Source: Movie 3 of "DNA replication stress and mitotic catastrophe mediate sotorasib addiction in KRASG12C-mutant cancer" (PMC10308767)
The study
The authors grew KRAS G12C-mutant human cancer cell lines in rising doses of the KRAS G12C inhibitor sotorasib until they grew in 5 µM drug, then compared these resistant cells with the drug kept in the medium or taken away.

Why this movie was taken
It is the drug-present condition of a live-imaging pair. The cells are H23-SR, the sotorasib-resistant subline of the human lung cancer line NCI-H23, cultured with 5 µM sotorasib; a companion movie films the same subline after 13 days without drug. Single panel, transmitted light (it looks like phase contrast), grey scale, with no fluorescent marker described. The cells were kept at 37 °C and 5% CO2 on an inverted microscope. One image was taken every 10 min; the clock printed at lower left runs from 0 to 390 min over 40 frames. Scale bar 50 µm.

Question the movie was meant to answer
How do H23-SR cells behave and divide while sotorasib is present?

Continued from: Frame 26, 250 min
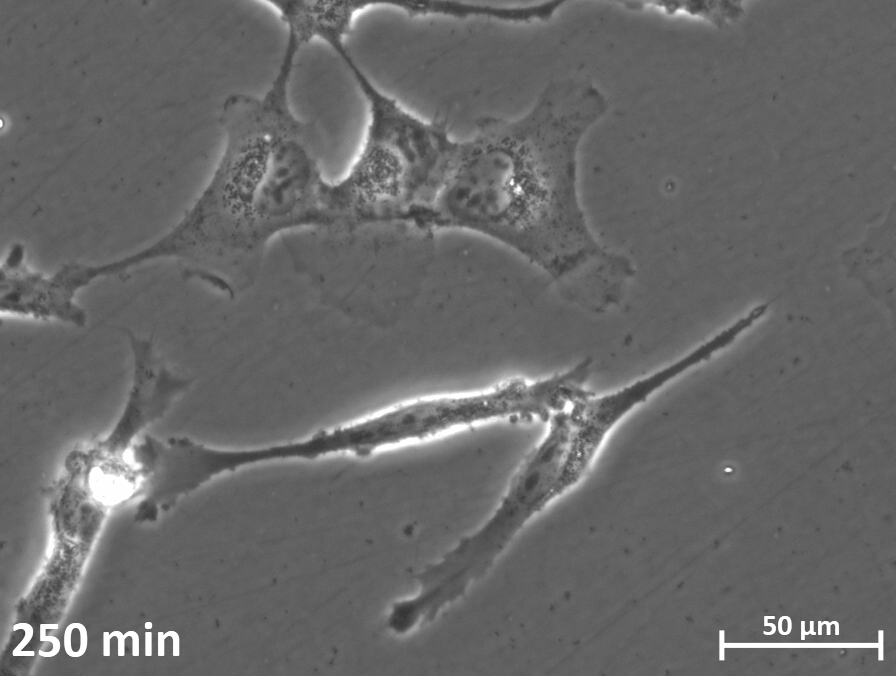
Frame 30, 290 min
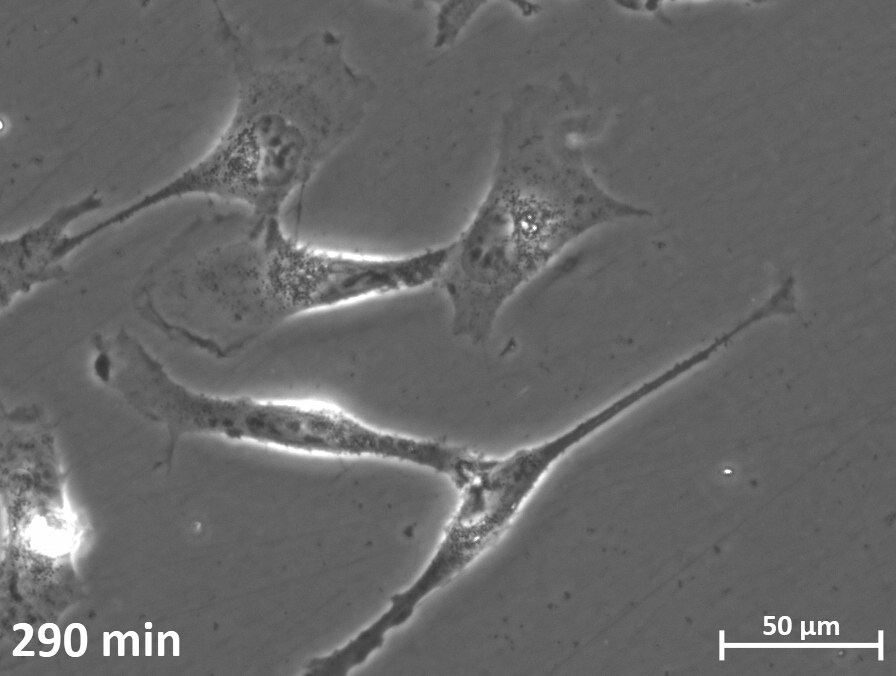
The resistant cells keep trading attachment for movement, and their contacts give way under tension. The spread group's upper cell moves out of view: its two tethers thin by 260 min, and by 270 min one is gone and the other is a thread. The cell keeping that thread then retracts a lower arm and opens a broad upper fan by 290 min, probably as Rac-driven protrusion shifts sides. Its neighbour spreads a large thin lamella, whose edge ruffles or folds at 290 min, while its body stretches between two remaining contacts.

In the second pair, the daughter touching the refractile body pulls its lamella back to a thin arm by 270 min, rebuilds a sheet by 280 min, then turns away. Contact inhibition is possible, but its neighbour is also leaving. Its sister's front leaves view by 270 min while its tail grips with a new foot, stretching it beyond 190 µm. Their contact knot is carried about 35 µm, so abscission still cannot be judged.

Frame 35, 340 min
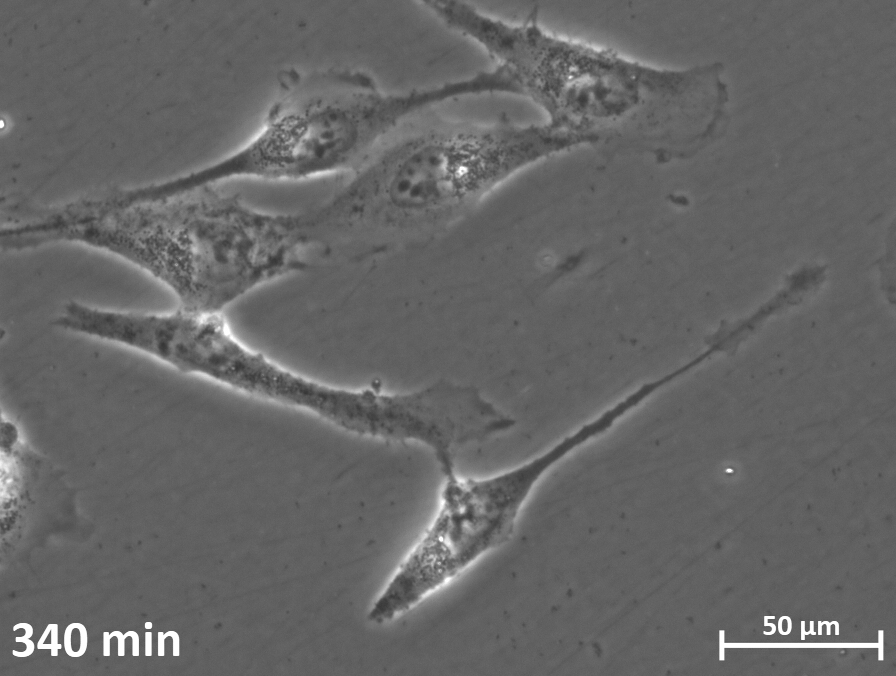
The resistant cells rejoin rather than scatter: contacts stretched almost to breaking survive, then widen. The right-hand cell of the spread group crawls away and draws its link to the lamella-bearing neighbour into a thread by 310 min. It then reverses, throws a broad, transient sheet backward at 320 min, and broadly recontacts that neighbour by 340 min. Tension through the surviving junction, probably cadherin-based, may help redirect Rac-driven protrusion. From 310 min a cell comes into view, perhaps the upper one that left, and joins two members while fanning a lamella away from them.

In the second pair, the daughter meets the neighbour's lamella by 300 min. It later withdraws its side lobe and builds a new lamella at its opposite end, better evidence for contact inhibition than its earlier turn. Its sister's former front retracts to a blunt point while the old tail's foot gains about 10 µm, suggesting another polarity switch. A narrow strand still joins them, so abscission remains unresolved.

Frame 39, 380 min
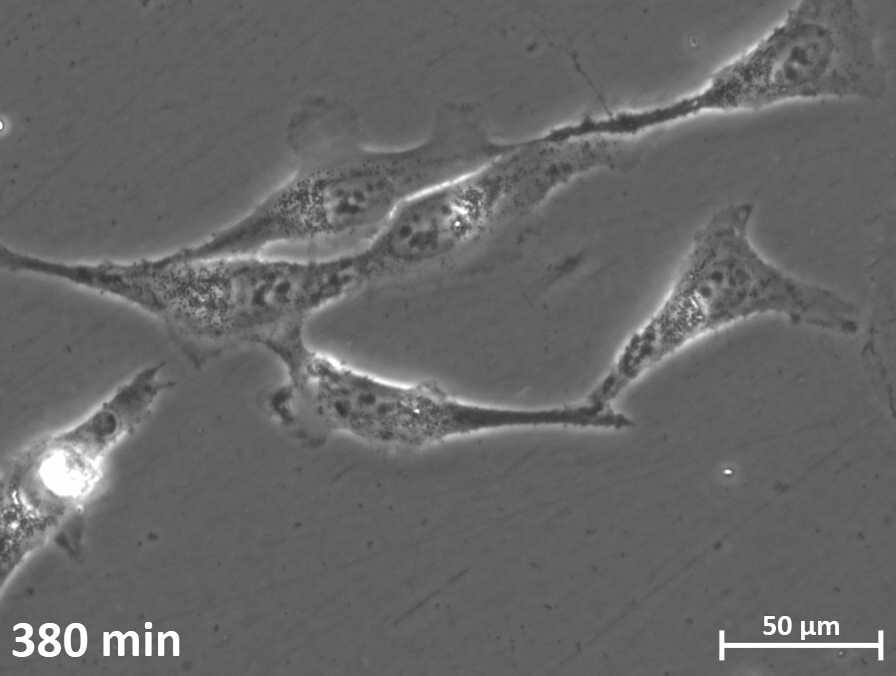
The second pair's far daughter completes its polarity switch under sotorasib. At 350 min only a hairline thread about 20 µm long links it to its sister; by 360 min its rear tip snaps forward about 50 µm and its body moves by a similar distance, while its front foot holds. Sudden adhesion release under RhoA–myosin tension explains this better than steady crawling. The foot then broadens into a lamella with two arms. Its sister withdraws its old arm about 50 µm by 350 min and reaches the far daughter's tail with a ruffling lamella at 360 min, when the thread is no longer visible. The end-to-end contact that follows may therefore be a new cell–cell junction rather than the old bridge, so abscission remains unresolved.

The cell that entered from above the spread group follows its lamella about 60 µm outward, stretching its contact into a long tail and pulling in its upper arm, probably leaving retraction fibres. The remaining members draw together, narrowing their gap, and one opens two thin lamellae along its free edge by 380 min.

The first pair's lower daughter, identified by the refractile body it has carried along the field's edge, returns farther into view with a round vacuole-like inclusion. It fans out a lamella, then narrows it to an arm within about 11 µm of the group. The body may be a dying or engulfed cell.

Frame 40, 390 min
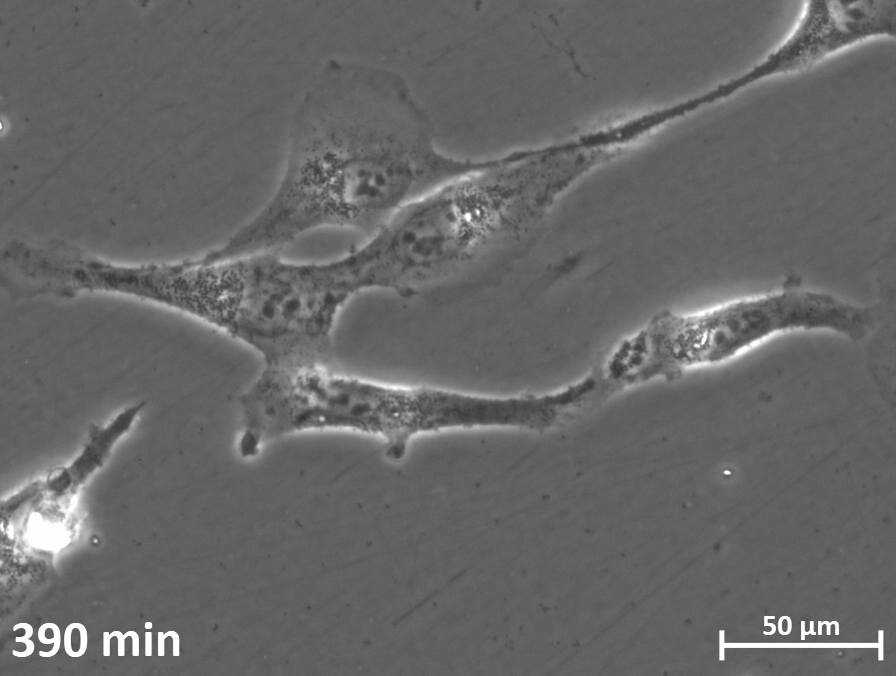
Sotorasib-resistant cells end the movie still polarising and re-adhering. The spread-group member with two small lamellae resolves them into one: the lobe nearer its nucleus widens into a broad fan whose edge advances about 10 µm, while the second lobe withdraws. One Rac-driven front has probably outcompeted the other, and the nucleus shifts several micrometres. The cell that came in from above moves about 20 µm farther out on a thinner but unbroken tail. A junction of the second pair's near daughter with the group widens from a narrow neck, evidence of strengthening contact.

The far daughter withdraws its upper arm and narrows into a spindle. The pair still meets at a thin neck, so its abscission remains unproven.

The first pair's lower daughter backs away, its body by nearly 20 µm, while the nearest group lobe also retracts. A brief contact between frames could cause this repulsion, but none was seen.

Over 390 min under drug, two cells divided and the daughters spread and migrated; one pair separated. Motility and mitosis therefore persist, but the pathway sustaining them is not shown.

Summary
H23-SR cells carry KRAS G12C, which can drive RAF–MEK–ERK growth signalling and is trapped GDP-bound by sotorasib. These resistant cells nevertheless kept moving and dividing in 5 µM drug. Adhesion and actomyosin, probably under Rac and RhoA control, switched them between spreading and rounding. One cell released its attachments by 20–30 min, stayed round for about two hours and furrowed by 160 min. A second migrated, reversed polarity at 50–60 min, rounded by 80–90 min and elongated with an indentation by 180 min. Both daughter pairs were spreading within 20 min of late constriction. The first pair separated by 240 min; the second was linked by only a hairline thread at 350 min, then touched again through 390 min. A three-lobed rounded cluster present at the start respread from 70 to 100 min, so it was viable; its two smaller lobes were probably fresh sisters, though their division was missed. From 130 min, spread cells and daughters extended lamellae, switched direction, and broke and remade contacts under tension, with no clear loss of motility by the end.

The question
The movie answers this partly. With sotorasib present, H23-SR cells attach, migrate, reverse polarity and form changeable contacts (60, 250 and 390 min). They also round up, cleave into two similar-sized daughters and respread (160–200 min). One pair visibly separates (240 min), whereas abscission in the second is unproven. No followed cell clearly died, although the refractile body could be a dying remnant. In the drug-free companion film, the cell followed also rounds, but it breaks up irregularly from about 200 min and its parts bleb or swell instead of respreading. That contrast fits harm from drug withdrawal, but with one small field per condition it cannot give a proliferation or death rate or prove that the drug made the difference. Without labels, ERK activity, chromosome segregation and the resistance mechanism remain unknown.

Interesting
1. Mitotic rounding lasted roughly 130 min in one cell and 90 min in the other. Slow spindle-checkpoint satisfaction could explain the longer hold. The duration is clear to within frame spacing; the cause is a guess. H2B and tubulin imaging with and without drug, in parental and resistant cells, plus brief checkpoint (MPS1) inhibition, would test it.

2. Sisters of the second pair stayed linked for about 170 min after constriction, ending with a hairline thread at 350 min, and then made contact again as one sister's lamella met the other's tail. Pulling need not hasten abscission: in HeLa cells, high bridge tension delays it (PMC9730121). The late contact is clear; whether the thread was the original bridge, and whether it was cut before the new contact, is uncertain. Live tubulin and CHMP4B, with E- or N-cadherin staining, would distinguish these.

3. A refractile body stayed with one cell through mitosis and went with its lower daughter; it can be followed at the field's edge to 390 min, so the cell bearing it then is almost certainly that daughter. It may be adherent debris, a dying cell or partial engulfment. Attachment is likely, engulfment weakly supported. Confocal membrane and lysosome imaging with annexin V would test this.

